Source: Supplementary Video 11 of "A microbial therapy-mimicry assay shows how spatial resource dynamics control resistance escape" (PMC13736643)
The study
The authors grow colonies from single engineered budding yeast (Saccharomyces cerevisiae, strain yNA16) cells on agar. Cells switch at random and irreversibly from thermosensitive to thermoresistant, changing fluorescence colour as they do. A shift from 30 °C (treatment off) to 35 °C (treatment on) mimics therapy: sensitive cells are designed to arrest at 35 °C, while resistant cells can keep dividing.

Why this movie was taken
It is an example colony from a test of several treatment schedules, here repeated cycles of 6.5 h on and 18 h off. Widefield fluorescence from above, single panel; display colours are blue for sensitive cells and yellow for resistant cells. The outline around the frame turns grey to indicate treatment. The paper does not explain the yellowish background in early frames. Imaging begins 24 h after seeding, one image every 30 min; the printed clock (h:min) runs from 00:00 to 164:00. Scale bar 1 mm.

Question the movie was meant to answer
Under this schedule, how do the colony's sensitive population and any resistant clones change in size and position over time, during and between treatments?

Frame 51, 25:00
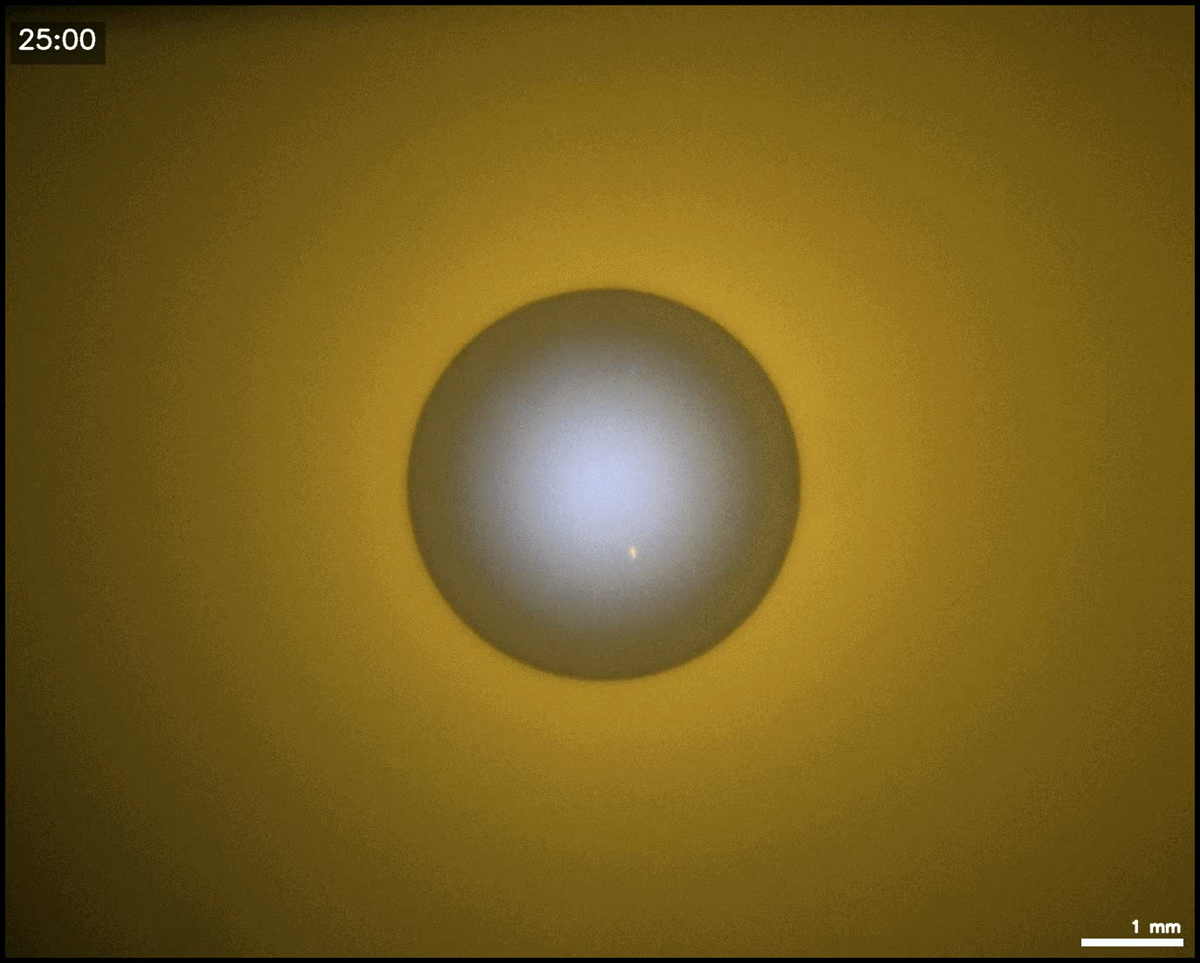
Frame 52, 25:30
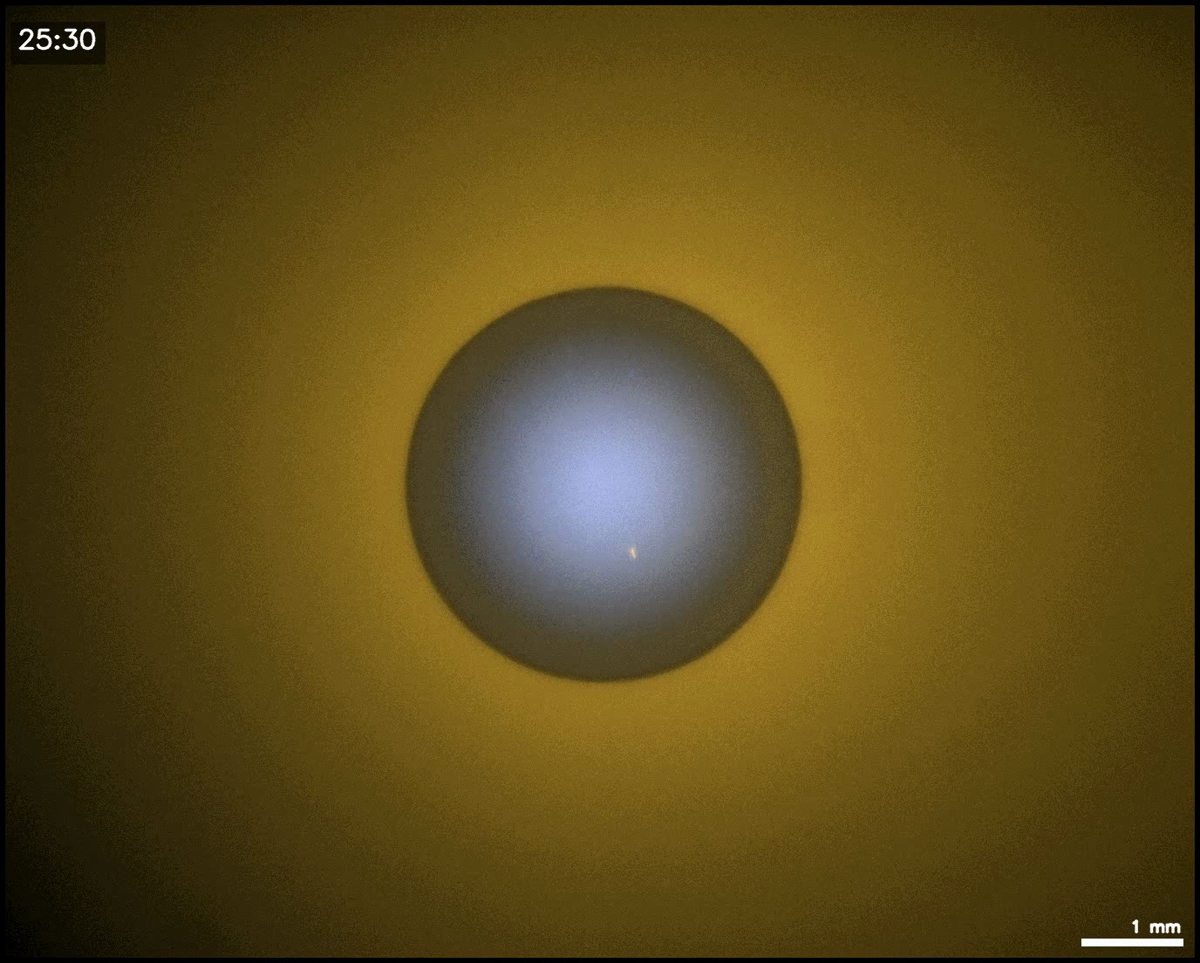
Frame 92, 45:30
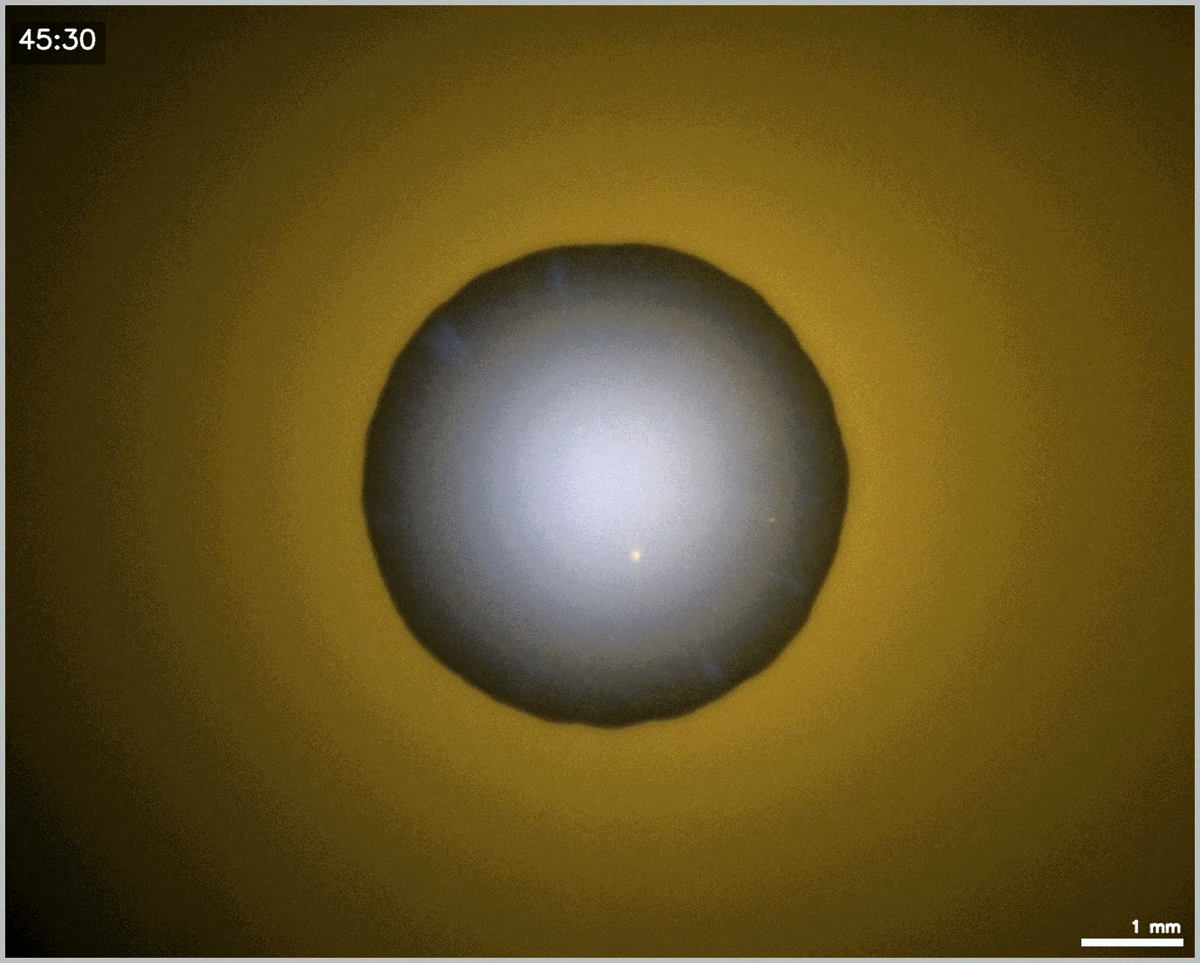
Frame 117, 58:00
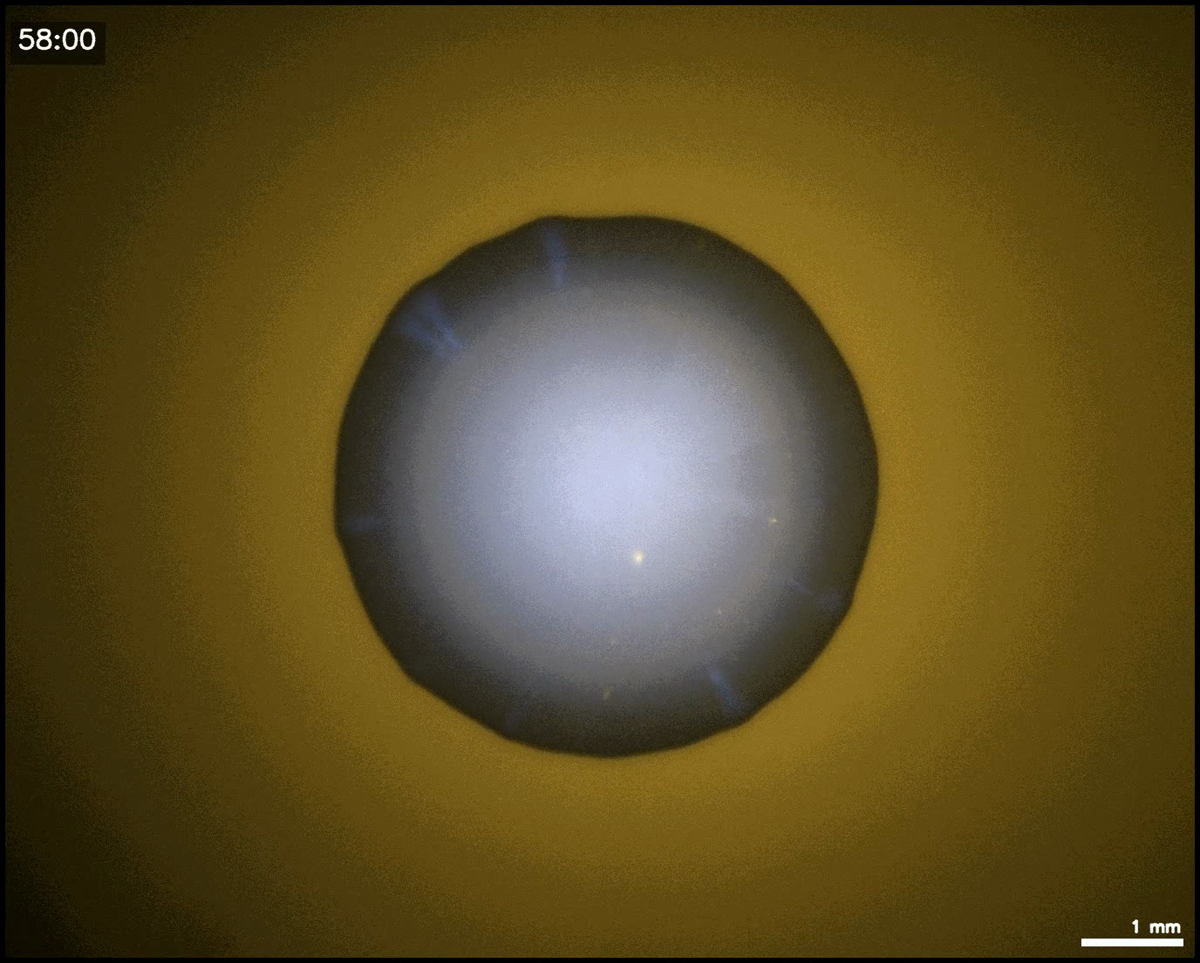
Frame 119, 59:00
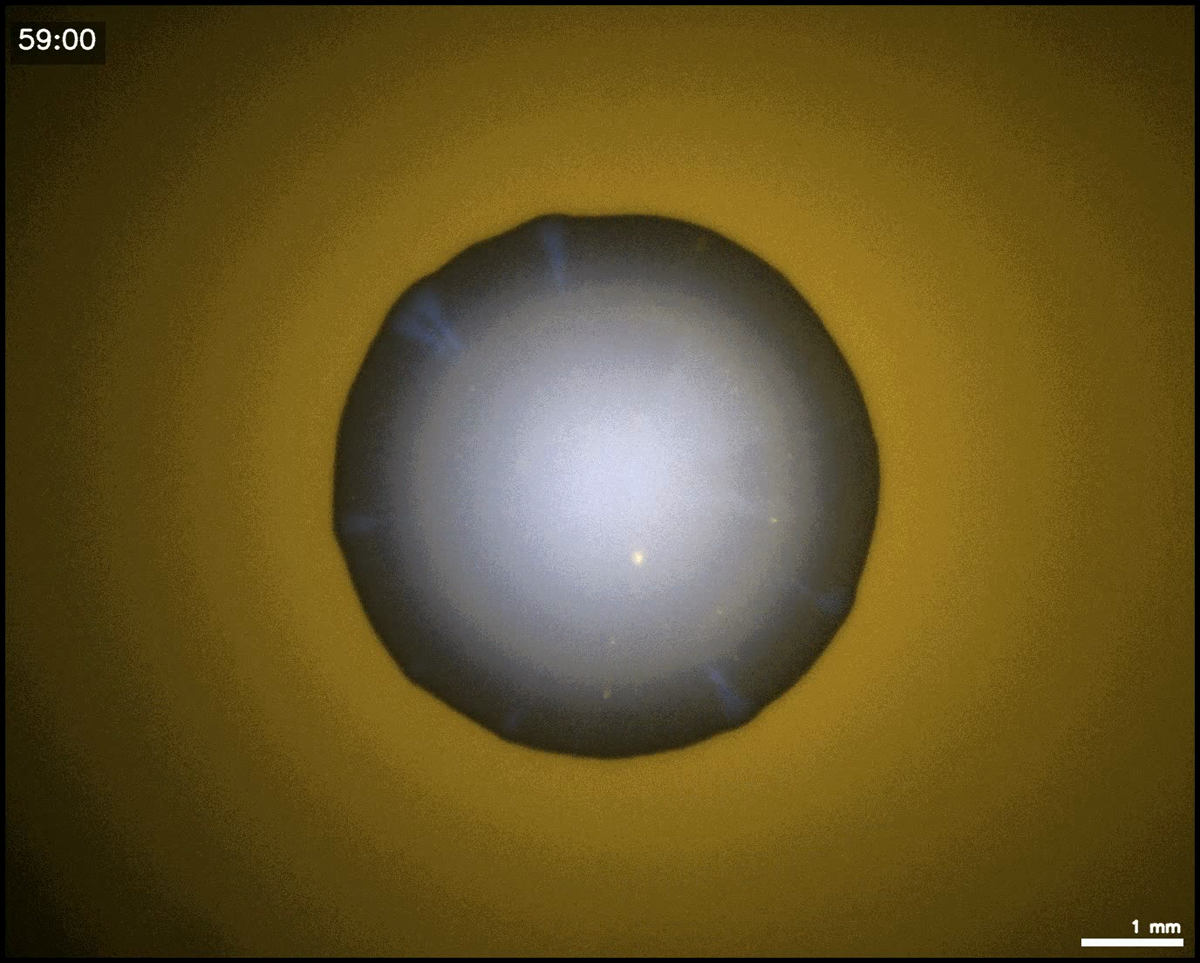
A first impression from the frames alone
Sensitive arrest is out of phase with the heat: the front moves through most of each pulse and stalls mainly in the break. Measured in the notes: the sensitive front weakens only over the last hours of each 6.5 h pulse. It creeps at about 10–17 µm per hour for many hours after cooling and recovers late in the 18 h break. The effective treatment is therefore displaced from the schedule. The cause is inferred: slow loss and slow rebuilding of the thermosensitive function, then regrowth of a dividing rim from few cells. If the lag is general, resistant clones gain mostly while treatment is nominally off, which matters for schedule design.

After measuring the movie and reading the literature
Heat slows sensitive yeast hours late
In repeated 6.5-hour heat pulses, heat-sensitive yeast at the colony edge keep spreading during the pulse and are slowest in the break that follows, a delay the paper itself measures, plots and builds into its model.

What could not be tested comes first: I had no temperature trace, no single-cell record and no molecular readout, so the cause of the lag is inferred.

In this colony the sensitive edge is fastest around heat and slowest in the break, in 5 of 6 cycles; the sixth supports only the first half (27 um/h in heat against 19 before it). In cycles 1-5 the edge speeds up for 1-2.5 h, drops below 90% of its starting speed only 4.5-7 h in, and still moves at 22-28 um/h when heat ends. It then creeps at about 13-17 um/h, spending 11-12.5 h of each break below 20. It does not stop.

A lag after cooling appears in 3 of 3 other treated movies and no cycling in 1 of 1 untreated movie. It is not always mainly in the break: in the 14 h pulse, 7 h of slow growth fall inside the heat, and in 9 h pulses 1-2 h do. The displacement therefore depends on pulse length.

Slow warming is unlikely. At the first heat onset 120 of 120 edge angles accelerate in each of 4 treated colonies, against 6 of 120 in the untreated colony at the same hours. Slow cooling is less directly excluded. A kymograph shows the steps without tracking and no frames are duplicated.

The claim that resistant clones gain mostly while treatment is off is only weakly supported: 2 of 2 clones measured gain in both phases, at 14.5 um/h off and 11.7 on in this movie, and about 35 off and 26 on in the 9/18 movie. The excess per hour is modest; breaks dominate largely because they are long. Slow loss and rebuilding of CDC26 function, and regrowth from few cells, remain plausible and untested.

The source paper already holds the finding. It describes a substantial regrowth lag in which mutants keep advancing, derives the delays in hours, plots the radial speed curve (Supplementary Fig. 1a) and growth under this schedule in 25 colonies (Supplementary Fig. 8e), and shows modelled growth lowest in the breaks (Supplementary Fig. 11). One measured difference: that modelled growth falls to zero in breaks by about the sixth cycle, while this colony's plateau stays near 13-17 um/h through cycle 5; the authors themselves report an inter-cycle feedback the model lacks. The nearest other paper opened, PMC9789051, has a related colony assay without heat cycles in the passages read. All that is left is an early speed-up I found unremarked but visible in their plot, probably simple warmth before arrest.

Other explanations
1) Slow warming or cooling of the agar. Against: the prompt speed-up in 4 of 4 colonies; the authors monitored agar temperature by thermocouple. The speed-up tests warming, not cooling, so slow cooling is less well excluded. About 5% as main cause.
2) Outline drawn at the wrong time. Against: speed-up coincides with the first grey onset in 4 of 4; the paper's plots show the same phase. It stays on about 0.5 h longer than the nominal pulse, too little to matter. About 2%.
3) Tracking or display artefact. Against: overlays fit, the stepped edge shows in a kymograph without tracking, no duplicated frames. Explains the brief dips and the poor data after about 148 h. About 2%.
4) Nutrient decline with colony size. Explains falling peak speeds, not the cycling, absent in the untreated colony. About 1%.

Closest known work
PMC13736643 (source, opened): same strain, lag, speed curve and schedule consequence. Left as new: only the early speed-up as a remark, and a per-phase clone gain from two clones.
PMC9789051 (opened in passages): nearest other paper; yeast colonies with fluorescence-coupled resistance, where hygromycin halts sensitive cells and resistant clones at the edge expand. It differs in drug and no repeated heat or lag measurement in the passages read.
PMC8443724 (not opened, listing): mixed resistant and sensitive bacterial colonies under antibiotic; no pulses in the opening shown.
PMC8517191 (not opened, listing): growth and recovery after pH pulses in bacteria.

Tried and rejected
Cycle 6 by the first tracker failed; a stricter tracker at 16 angles recovered its heat phase but not a reliable break. Clone area by fixed yellow threshold sits well inside the clone. Clone half-maximum depends on brightness, its derived speeds were NaN, and it failed in the 9/18 movie. The kymograph valley works only after about 130 h in main and from 60 to about 86 h in 9/18; elsewhere it jumps to the image limit. Minimum speeds in breaks were set aside because of brief trace steps. Half-recovery was undefined for all 3 cycles listed in 9/18 and for 1 of 5 in 4/18, so it is quoted for main only. In 4/18 only 2-5.5 h per break fall below 20 um/h, so that threshold is not general. My earlier statement of clone against whole-phase rim averages mixed different hours and is replaced by same-hour values. The earlier upper limit of 39% for the speed-up was from rounded values; it also included cycles already recovering, so I now use first onsets only.

